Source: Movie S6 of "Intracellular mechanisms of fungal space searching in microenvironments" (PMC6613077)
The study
The authors use live-cell laser-scanning confocal microscopy to film hyphae of the filamentous fungus Neurospora crassa, on open agar and inside PDMS microfluidic structures, and ask what the microtubules and the Spitzenkörper (a vesicle assembly at the hyphal tip) do as hyphae grow and branch.

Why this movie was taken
It belongs to the unconstrained control set and shows lateral branching on agar, for comparison with branching in microfluidic chambers and channels. The strain carries GFP-tagged microtubules (Bml+sgfp; FGSC 9519). Left panel: microtubule fluorescence, shown in a blue-green-yellow colour scale; the scale is not explained for this movie, but brighter colours appear to mean stronger signal. Right panel: the same field in transmitted light, showing the hyphal outline. A parent hypha and a side branch are both already present in the first frame. Scale bar 5 µm in each panel. 100 frames; the frame interval is not stated and no clock is printed.

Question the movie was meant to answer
How are microtubules arranged in the parent hypha, at the branch point and in the branch, and how do they change over time?

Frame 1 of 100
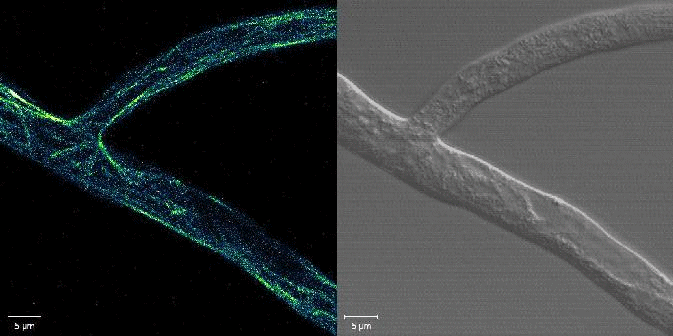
A Neurospora hypha is a walled tube that grows at its tip and branches to explore new territory. Cytoplasm, nuclei and vesicles move from the parent into a branch, and microtubules serve as tracks for motor-driven transport and help position nuclei. GFP on β-tubulin reports these polymers above a diffuse haze, probably unassembled tubulin plus out-of-focus filaments. The movie asks how this array is laid out through a branch point on open agar, with no walls to steer growth, and how it changes.

Here the branch is already well established: it is a long tube, somewhat narrower than its parent, its tip is out of view, and its cytoplasm is continuous with the parent's, with no septum visible at its base. Most microtubules run lengthwise, many close to the cell cortex. One bundle bends around the crotch, lining both the branch and the parent beyond it, while the strongest bundle follows the parent's wall up to the opposite corner. Shorter, oblique filaments lie inside the junction, so order is looser there. Beyond the branch, the parent contains a smooth, granule-poor region where tubulin signal is weak, probably a large vacuole that pushes microtubules toward the periphery. A single frame cannot show polymer growth, sliding or filament polarity.

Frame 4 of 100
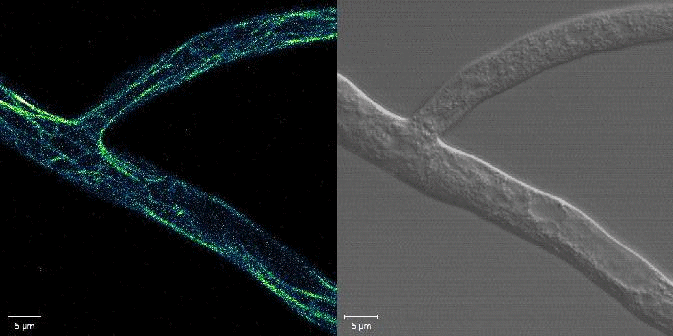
The cytoplasm is creeping through the junction and carrying microtubules with it, inside walls that do not move, as expected well behind the tip. Granules and filaments shift together from the near side into the branch and along the parent beyond it, by roughly 0.2–0.3 µm per frame. The brightest stretch of the strongest bundle advances with them along the parent's wall, toward the corner opposite the crotch. This fits slow bulk flow; Neurospora cytoplasm can stream far faster (PMC2694278). Bundles can therefore change place without growing, although motors could also slide them.

A second strand beneath that bundle now converges on the corner, and a fainter filament leads from the corner into the branch, so tubulin tracks line both sides of the neck. Polymerisation, transport or a shift into the focal plane could each explain these strands. The bundle bending round the crotch persists, splaying and tightening on the parent side, so it looks longer-lived than the short oblique filaments in the junction. The smooth region's edge rounds up while its tubulin signal stays weak, which fits a deformable vacuole.

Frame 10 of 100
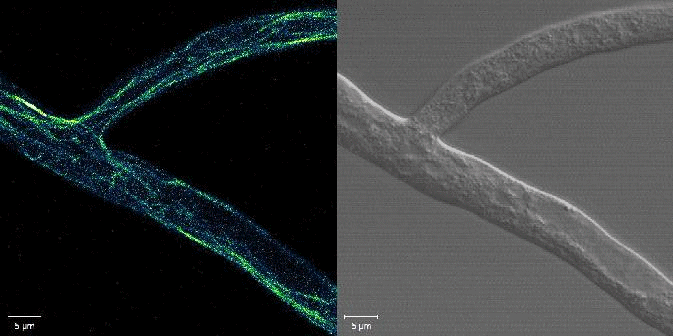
Microtubule signal at the branch neck is shifting from one side to the other while the walls stay put. The bundle round the crotch is strong through the first half of the interval, then thins, and by frame 10 it is a faint curve ending in short, forked filaments on the parent side. My earlier view that it is longer-lived needs qualifying: the route persists, but its polymer content does not stay constant. Partial depolymerisation, unbundling or filaments leaving the focal plane could each explain the loss.

At the opposite corner, the strong parental bundle now bends smoothly into the branch, making the link there more continuous. The second strand beneath it separates from the corner, and fine filaments slant across the neck toward the crotch. The branch therefore keeps tubulin tracks on both sides, probably preserving transport as individual filaments turn over.

Beside the presumed vacuole, microtubules still hug the parent's walls, supporting its exclusion of them from the interior.

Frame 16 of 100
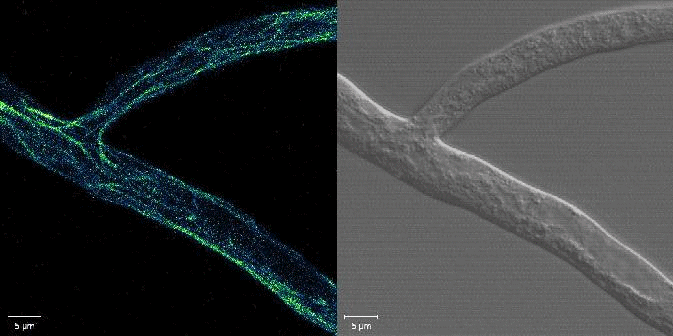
The junction is rebuilding one microtubule route while loosening another, so the weak crotch bundle at frame 10 was a temporary state. Signal there recovers over the next few frames, and by frame 16 a smooth hook again links the branch to the start of the parent beyond it. Regrowth along the cortex, rebundling or return to the focal plane could each explain this.

At the opposite corner, the continuous link into the branch thins, and the brightest part of the bundle feeding it keeps sliding forward, about 5 µm since the first frame. That is close to the cytoplasm's own drift, so it is probably carried. Beneath it, a parental strand strengthens and ends inside the junction at frame 15; by frame 16 it curves across the branch mouth, nearly parallel to the hook. Its end advances faster than the drift, so growth or active sliding probably adds to transport, though bending into focus is possible. It would give motors a track past the branch as well as into it.

Farther along the parent, the presumed vacuole's smooth profile moves away from the branch with the granular cytoplasm, and a strand near that end fades.

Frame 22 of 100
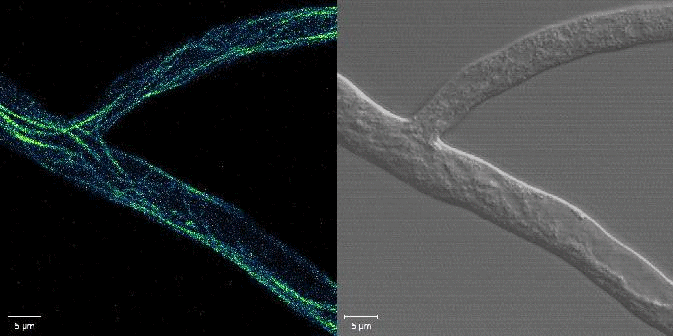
The junction is shifting its microtubule signal back toward the corner opposite the crotch, so the restored hook was again temporary. The hook is sharp through frame 17, breaks up at frame 18, and by frame 22 only a fainter strand passes the crotch, angling into the parent's interior rather than hugging the bend. Such a quick loss fits depolymerisation, release from the cortex or movement out of focus.

Meanwhile, the parental bundle at the opposite corner regains a strong, continuous link into the branch. Beneath it, bundles fan out within the parent before the branch; one strong bundle fades before reaching the neck, while thinner strands curve past the branch mouth. Together these probably offer motors both a turn into the branch and a route onward.

The strand near the far end of the presumed vacuole returns and, by frame 22, curves along its smooth lower edge. Its earlier fading was therefore not lasting displacement; the vacuole probably deflects microtubules around itself.

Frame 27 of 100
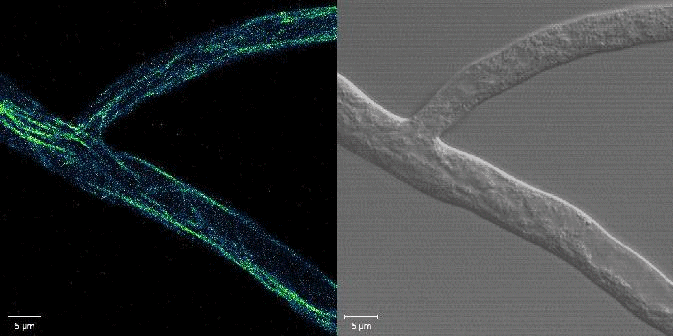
The microtubule route from the parent into the branch is loosening again, while a new cortical track forms in the parent beyond it. The link at the corner opposite the crotch dims, briefly sharpens at frame 26, then frays into short, speckled filaments at frame 27. The parental bundles feeding the junction remain strong and closely parallel, but most now fade inside it. The strands curving past the branch mouth shorten or weaken, leaving only a faint trace onward. Turnover seems concentrated where filaments must bend or diverge, although tilting out of focus could also hide them.

Just past the crotch, a strand along the parent's wall brightens from about frame 24 without clearly rejoining the branch. This probably reflects growth or bundling along the cortex rather than recovery of the old hook.

Within the branch, signal along the inner wall near the neck weakens while finer filaments run through the interior and cross obliquely, so its tracks are redistributed rather than lost. The walls remain fixed.

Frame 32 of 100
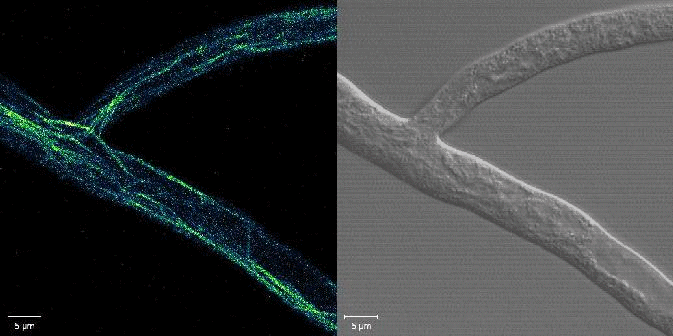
The junction is gathering its microtubules into one shared focus, so the fraying at frame 27 was again temporary. From frame 28, strands from the parent and the branch meet in the neck. Their meeting point then shifts, in small steps of about 2 µm overall, from near the opposite corner toward the crotch. By frame 32 a strong, nearly straight parental bundle reaches this point and turns sharply into a thickened branch bundle, while thinner strands continue into the parent beyond, one slanting through its interior. The shift follows the direction of the cytoplasm's drift but runs somewhat faster, so flow probably carries the filaments while zippering or motors tighten the meeting point. Filaments crossing at different depths could also look joined.

The deeper parental bundles lose their parallel order, becoming wavy and then fragmented.

Farther along, the presumed vacuole's near end has been displaced farther from the branch along with the granular cytoplasm around it, and a faint strand now crosses the parent beside it, probably wrapping around that end.

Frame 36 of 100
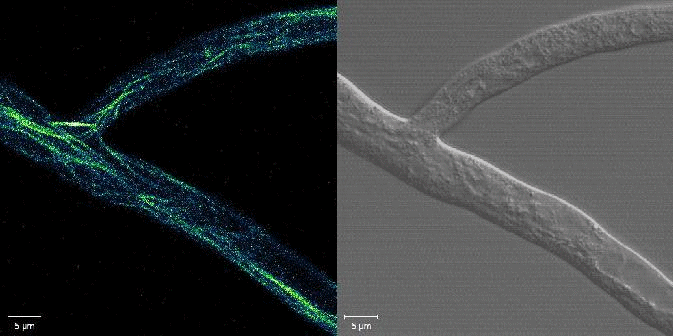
The focus holds instead of dispersing, and microtubules on the parent side are building tracks past it. The short bundle entering the focus brightens and stays nearly straight across the branch mouth, swinging slightly as its end near the crotch barely moves. That fits a crosslinked bundle held taut between two anchor points, and this focus now outlasts the earlier links, though tension is inferred. Its join to the branch bundle thins at frame 35, then strengthens, and the branch bundle forks a little way in.

From frame 33 the crotch hook re-forms, running from the focus into the parent's cortical strand. By frame 36 that strand has dimmed farther along.

Deeper in the parent, the fragmented bundles realign into long, near-parallel strands reaching beyond the branch mouth, probably by growth and rebundling, restoring a through route. The strand crossing beside the presumed vacuole is gone by frame 33, so that wrapping was brief or left focus.

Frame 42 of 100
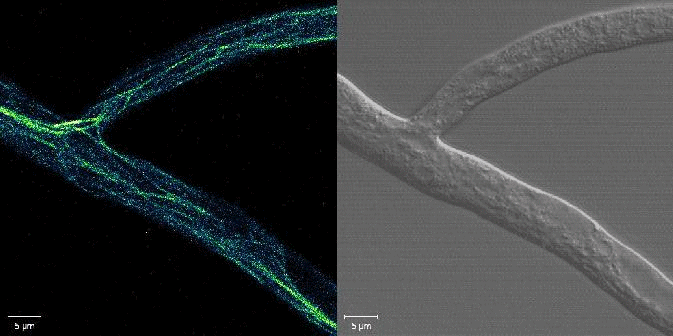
The microtubule focus at the crotch persists, and the parent is feeding it through a more compact route. Broad, loosely parallel parental bundles narrow into one strong bundle from about frame 39. By frame 42 it curves into the focus along a second strand beneath the original bridge, probably by zippering and rebundling. The bridge arches at frames 38–39 before tilting and straightening. This weakens my idea that it is constantly taut: it may be pushed as well as pulled, with its crotch end staying nearly fixed.

The through route loosens in return. Deeper strands fan obliquely across the parent at frames 38–40, then fade near the junction, leaving segments beyond it, while the crotch hook sharpens into a continuous cortical track.

Within the branch, the thick bundle near the neck gives way to longer, finer strands, and signal strengthens along the inner wall farther out, probably through growth or movement into focus. The presumed vacuole's near end shifts away from the branch, and a faint strand again curves beside it.

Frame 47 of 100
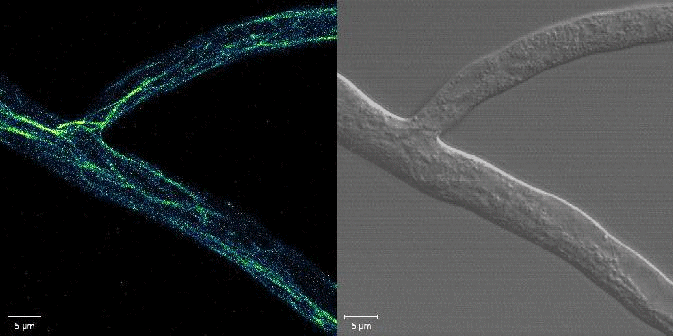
The microtubule focus at the crotch keeps its place while the tracks joined to it are exchanged. On the branch side, a short bundle appears at frame 43 and becomes a strong, nearly straight track by frame 47, reversing the earlier loss there. It could come from growth, zippering of the finer strands or movement into focus. On the parent side, the strand beneath the bridge fades while the bridge arches more from frame 45. A second parental bundle strengthens at frames 46–47 and converges with the first at a sharp kink where the bridge begins. The bent bridge between two persistent joints again suggests compression or slack. The cytoplasm still drifts toward the branch, so flow pushing the parental side against a held crotch end could bend it, as could motor-driven sliding.

The crotch hook persists, and its cortical strand brightens farther along the parent. By frame 47 that strand turns inward. Ahead of it, a smooth, low-tubulin strip now lies against the parent's wall, nearer the branch than the original region, and granular cytoplasm reaches the wall between the two. A second vacuole, or another lobe of the first, has probably taken up this place and deflects the strand.

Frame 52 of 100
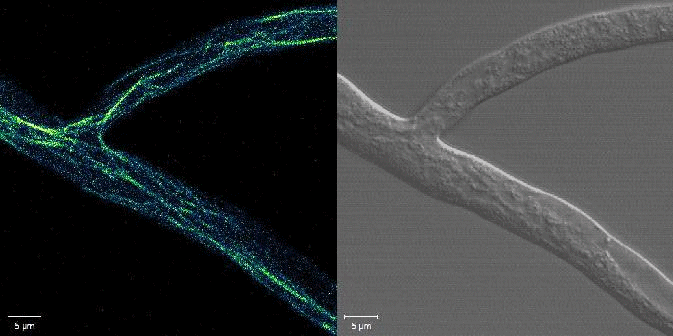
The branch's main microtubule bundle is switching partners at the crotch, from the bridge toward the hook, so the focus works as an exchange point rather than a fixed joint. The arched bridge straightens by frame 49, which fits released compression or slack. Its crotch end then weakens, leaving a gap at frame 51, when the branch bundle runs most continuously round the hook into the parent's cortical strand. By frame 52 a dimmer bridge nearly reaches the neck again, so the break was partial or briefly out of focus.

The branch bundle ends abruptly at frames 48–49, then continues beyond a bend as a finer strand, probably by growth or by joining existing filaments. Farther out, the inner-wall bundle brightens.

In the parent, interior strands lengthen past the branch mouth, rebuilding the through route. The nearer smooth strip narrows as granular cytoplasm with tubulin haze moves in below it, and the inward-turning strand disappears, consistent with deflection by the strip. The original low-tubulin region now begins about 30 µm from the crotch, where granular cytoplasm still reaches the wall.

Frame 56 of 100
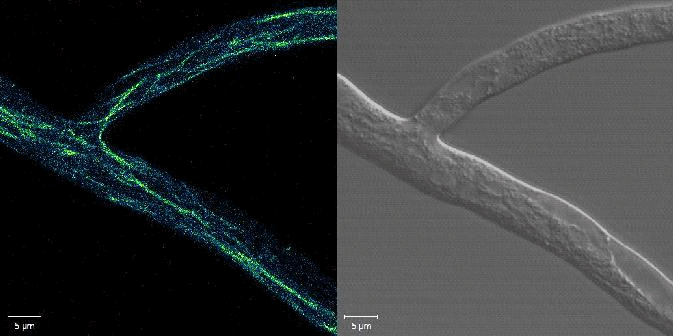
The switch from bridge to hook is now completed: the branch's microtubules connect mainly round the crotch to the parent beyond it. The bridge collapses to a faint trace by frame 53 and stays weak, so its partial recovery at frame 52 was brief. The parental bundle that fed it ends abruptly at frame 53, then extends straight past the branch mouth at frame 54. By frame 55 a slanting strand reaches the parent's cortical track, probably through growth or sliding, but by frame 56 this route is in short pieces.

The hook meanwhile thickens and lines up with a long interior strand. At the neck, the branch bundle splits into two strands that still converge at the crotch, supporting a persistent anchoring or crosslinking site there.

A short segment deeper in the parent shortens mainly at its near-side end while moving past the branch mouth, in the same direction as the drifting cytoplasm. This suggests depolymerisation of a piece that is also being carried. Farther along, a narrow smooth strip still lies against the parent's wall without reaching nearer the branch, cytoplasm still separates it from the larger presumed vacuole, and the strongest bundle there runs along the opposite side.

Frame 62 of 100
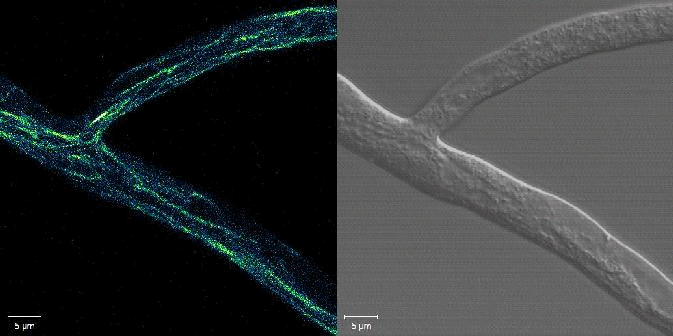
The junction is switching the branch's main link back from the crotch hook to the parent bundle on the near side, so the frame 56 handover was temporary. The branch bundle at the crotch shortens and fades by frame 58. At frame 59 a strong parental bundle bends sharply toward the branch on the side of the opposite corner, meeting a short, very bright segment in the neck. Both ends of that segment then move roughly 2.5–3 µm into the branch by frame 62 while a gap opens at the bend. That is several times faster than the cytoplasm's own drift, so flow alone is not enough. It fits a bundle that breaks at a tight kink and is then slid by motors or springs straight, although growth at one end and loss at the other could look similar. By frame 62 finer strands line up with it farther along the branch.

The new bend lies away from the crotch, so the anchoring site there is not the only one. The hook still persists in weaker form, brightening briefly at frame 61, while the long interior strand beyond it breaks into thinner pieces. The presumed vacuole's stepped edge becomes a smoother taper, and the strongest bundle there remains opposite it.

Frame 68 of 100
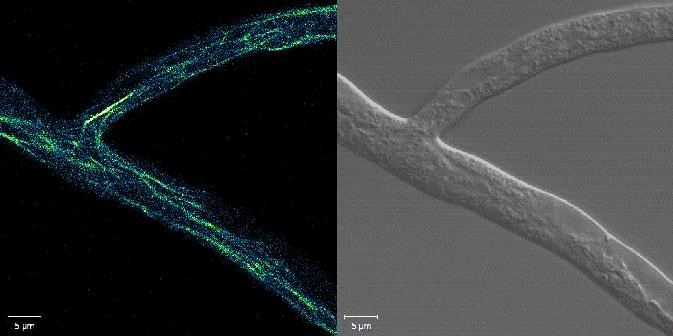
The branch is consolidating a microtubule bundle in its own neck while its link to the parent comes and goes. The parental bundle briefly meets the crotch hook at frame 63, then reconnects to the neck bundle through a sharp V-shaped kink at frames 64–65. By frame 66 that kink has broken up, and the parental side ends in short, scattered filaments.

The neck bundle does not retreat with it; instead its bright, straight part lengthens from roughly 3–4 to about 8 µm. Most is added at the branch-facing end, which advances about 4 µm, while the parent-facing end reaches back about 1 µm. Extension in both directions cannot come from sliding the whole bundle, so this phase differs from the one-way shift before frame 62. Growth, zippering onto the dimmer strand ahead, or filaments sliding apart within the bundle all fit. Its brightest stretch also creeps into the branch, so the bundle is not simply fixed.

The hook sharpens into a continuous cortical route at frames 65–66 and persists more weakly afterwards, so the branch is not cut off from the parent's tracks. The presumed vacuole's edge keeps deforming, becoming stepped again by frame 68.

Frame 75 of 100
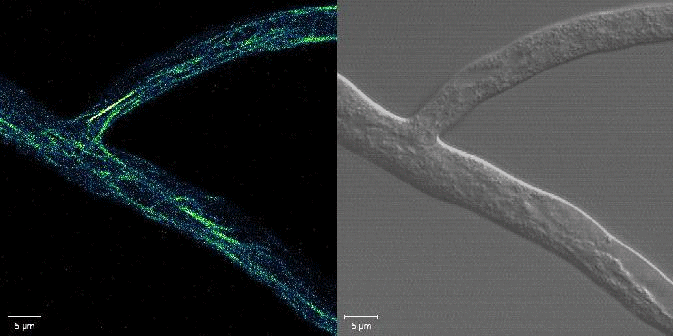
The neck bundle has stopped lengthening and now holds steady, while the crotch hook takes over as the branch's clearest link to the parent. The bundle stays straight and about 8 µm long, with its parent-side end free of any strong parental bundle. Its near end creeps less than 1 µm into the branch, while granules in the branch base move at roughly 0.2 µm per frame. The bundle therefore lags the cytoplasm a little, so it may be loosely held, but firm anchoring is not shown. Its steady length fits slow turnover, probably helped by crosslinking.

From frame 69, fine strands join its near end to the crotch, one curving back into the parent by frame 71. The hook then thickens and by frames 74–75 runs beside the neck bundle along the branch's inner wall, probably by growth or zippering. On the parent side it turns into the interior and fades past the branch mouth.

Parental bundles feeding the junction thin into scattered strands. Farther along, the continuous tracks of frames 70–71 break up, leaving a bright, short bundle before the presumed vacuole, whose wall-side territory changes little.

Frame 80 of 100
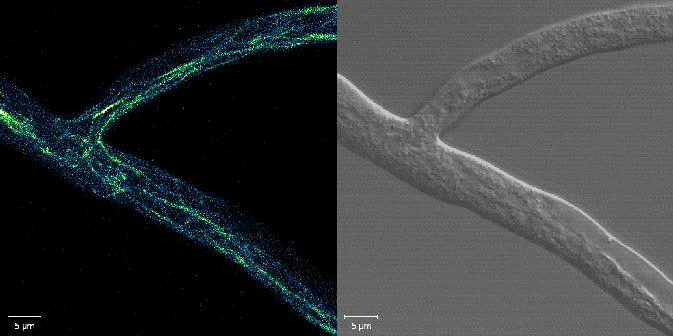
The neck bundle's stable phase ends: it holds at about 8 µm through frame 77, then its bright part shrinks to roughly 5 µm by frame 80. Most loss, about 3 µm, comes from the end facing into the branch, the same end that lengthened most earlier. The parent-side end keeps creeping into the branch by less than 1 µm, about as fast as the surrounding granules. The bundle is therefore being carried rather than firmly anchored, while its branch-facing end loses polymer. A plus end switching to depolymerising could do this, but plus ends grow in both directions along mature Neurospora hyphae (PMC3741187), so direction does not identify them, and unbundling or tilting out of focus could look similar.

The hook persists alongside it and forks at the crotch. One arm dips into the parent's interior; the other weakens at frame 78, then by frames 79–80 turns smoothly into the parent beyond. The branch therefore keeps its link to the parent as the neck bundle shrinks.

On the near side, a parental bundle strengthens from frame 78 but still fades before the junction. Beyond the branch, the short bright bundle gives way to longer parallel strands, restoring lengthwise order, while the presumed vacuole barely changes.

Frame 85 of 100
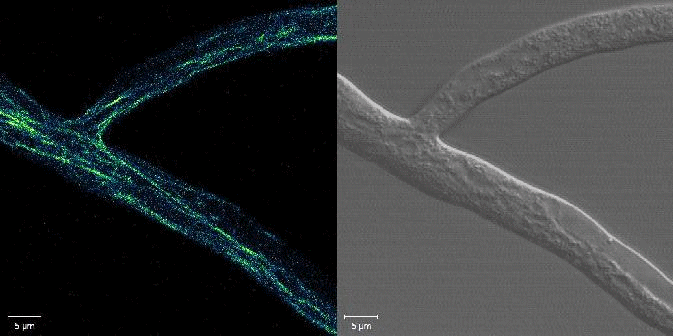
The parent is rebuilding its through route past the branch, while the crotch hook becomes one smooth track and the neck bundle keeps losing polymer. The hook's fork resolves from frame 81: the tangled arm in the junction fades, and a nearly straight strand carries the hook far into the parent, clearest at frames 82–84. Deeper, a long strand crosses the branch mouth by frame 83, probably through growth and end-to-end rebundling, though it already looks segmented by frame 85. Motors would have a turn at the crotch and a bypass beneath it.

The neck bundle's bright part shrinks from about 5 to 3 µm, now from its parent-side end, while its far end drifts about 1 µm farther into the branch at the pace of the cytoplasm. The remaining core is thus carried as it shortens. A dim strand remains toward the opposite corner, so unbundling may contribute.

The presumed vacuole's near edge stays about 18 µm from the crotch, but tubulin along the wall there dims, and the strongest strands lie along its inner edge. The dimming therefore does not need the vacuole to spread; local loss of filaments or a small depth change would suffice.

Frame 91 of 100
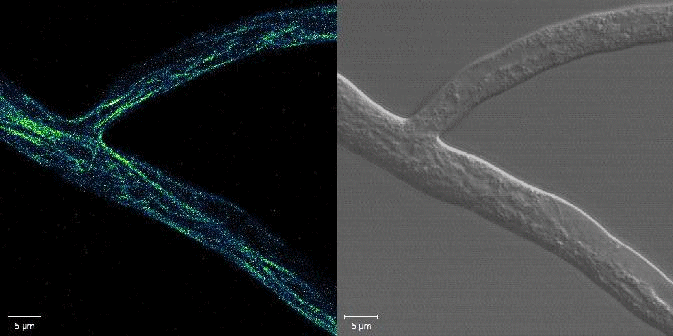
The junction is dismantling the parent's through route while the crotch hook is rebuilt onto a new cortical track. The deep strand crossing the branch mouth breaks up by frame 87, leaving short, disordered filaments. On the near side, parental bundles thicken into strong parallel tracks by frame 89 but fade abruptly at the junction, so polymer or bundling is again lost where routes diverge, unless the filaments tilt out of focus.

The hook never disappears: it kinks and splays into the interior at frames 87–88, then smooths. A bright segment just past the crotch at frame 90 becomes a long, nearly straight strand by frame 91, fitting growth or zippering outward from there. Beside it, a filament arcs around a rounded, tubulin-poor patch, perhaps a nucleus or small vacuole.

The neck bundle stops shrinking, holding a bright core of about 3 µm, and by frame 91 a fine strand rounds the opposite corner, giving the branch tracks on both sides again. The presumed vacuole barely changes.

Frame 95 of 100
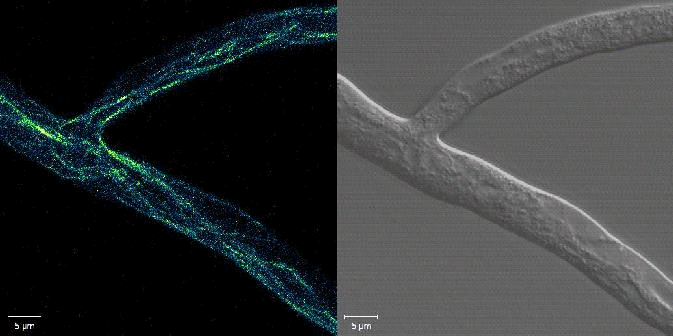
The parent is gathering its near-side microtubules into one compact bundle, while the branch's main link shifts from the crotch toward the opposite corner. The broad parallel tracks of frame 91 draw together from frame 93, and by frame 95 a single bright bundle remains as the deeper strands fade. This fits zippering by crosslinkers along with some depolymerisation. The bundle still stops at the junction, but the fine strand rounding the opposite corner strengthens at frame 94. By frame 95 it runs straight from the neck bundle into the parent and kinks back near the bundle's end, perhaps starting a new link like that of frames 64–65.

The hook weakens mainly at its tightest bend, leaving both arms. Its parental arm is long at frame 93, splays at frame 94, and is a short, bright cortical segment by frame 95, so the straight outward track was brief.

Beside the presumed vacuole, a long strand becomes continuous at frame 93, then dims to an arc along the vacuole's edge.

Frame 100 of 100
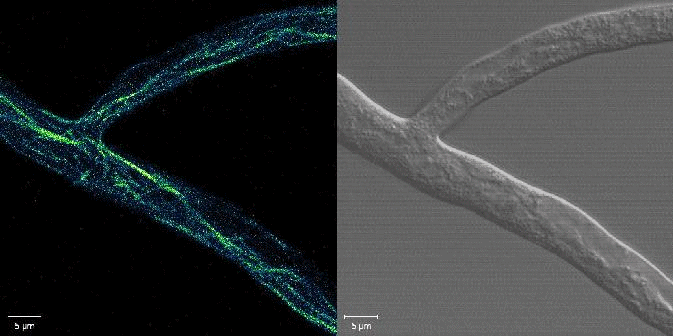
The parent is rebuilding a lengthwise microtubule route past the crotch, while the branch regains tracks round both corners of its neck. The hook's parental arm lengthens at frame 96, so its shortening at frame 95 was temporary. It varies, then by frame 100 is a straight strand running about 13 µm from the crotch, turning inward where the presumed vacuole begins and lining up with interior strands beyond. The near-side bundle now almost meets it across the junction, probably through growth or sliding followed by bundling.

The kinked link I suggested at frame 95 did not form: from frame 97, the strand instead rounds the opposite corner smoothly along the parent's wall, separate from the near-side bundle. The hook stays faint at its tightest bend, and the neck bundle keeps its short core.

Across the movie, lengthwise, often cortical routes recur while individual links at the junction usually come and go. The cytoplasm drifts steadily through the junction into both arms, so bundles are renewed partly by being carried along, and the recurring order probably keeps transport open to branch and parent alike.

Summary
The parent hypha and its branch share one cytoplasm, in which microtubules probably serve as transport tracks. The walls stay fixed, as expected well behind a growing tip, while the cytoplasm drifts steadily from the near side into the branch and along the parent beyond, at roughly 0.15–0.35 µm per frame. Granules and microtubule bundles move together, so part of the array's change is transport, probably by bulk flow; the rest is continual rebuilding. Most microtubules run lengthwise, often near the cortex.

At the junction, the branch's main link alternates between the crotch hook (frames 1, 16) and the opposite corner (frames 10, 22). Filaments then gather at a focus near the crotch from about frame 28. A bridge from the parent feeds this focus until the hook takes over by frame 56. A bright neck bundle appears around frame 59, shifts 2.5–3 µm into the branch by frame 62, lengthens to about 8 µm by frame 68, holds until frame 77, then shrinks to about 3 µm by frame 85 while its core is carried inward. By frame 100, tracks round both corners and a lengthwise route past the crotch is re-forming. Polymerisation, zippering and sliding probably add to transport, but a single optical plane cannot separate them from focus changes. With no frame interval given, no rates per second follow.

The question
In the parent, microtubules form long, mostly parallel bundles that follow the walls or the interior and skirt low-tubulin regions. In the branch they also run lengthwise, often along both walls. At the branch point they bend, cross and converge, linking branch and parent round either corner, while other strands pass the branch mouth. Routes come and go, but lengthwise order recurs.

The movie answers the arrangement clearly (frames 1, 52, 100) and the changes partly: drift and rearrangement are plain (frames 1–16, 27–32, 52–56, 59–85), the mechanism of rearrangement is not. Polarity, the branch tip and branch initiation are not shown.

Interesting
1. The crotch may hold a crosslinking or anchoring site. Bundles meet there from about frame 32 to 56 while their partners change and the cytoplasm drifts past. I am moderately sure of the convergence and unsure of the anchor, since filaments may only overlap in depth. Fast z-stacks and laser cutting of the bridge would test this.

2. The neck bundle first jumps into the branch faster than the cytoplasm drifts, then lengthens, mostly at its branch-facing end, and later shrinks, first at that end and then at the parent-facing end. Its core meanwhile creeps inward at about the drift rate or slightly less. The movements are fairly certain; whether ends grow and shrink or filaments zipper and unbundle is not. Labelling an EB1-type end protein and bleaching a mark on the bundle would separate growth, sliding and carriage by flow.

3. The smooth, low-tubulin region, probably a vacuole, is displaced away from the branch with the drifting granules over the first half of the movie. From about frame 42 a second smooth strip, perhaps another vacuole or lobe, lies nearer the branch with its near edge about 18 µm from the crotch; it narrows around frames 50–58, then reopens. Strands curve round these regions. I am fairly sure of the association and unsure whether vacuoles displace microtubules or motors shape vacuoles. A vacuolar marker combined with microtubule depolymerisation or motor mutants would test this.

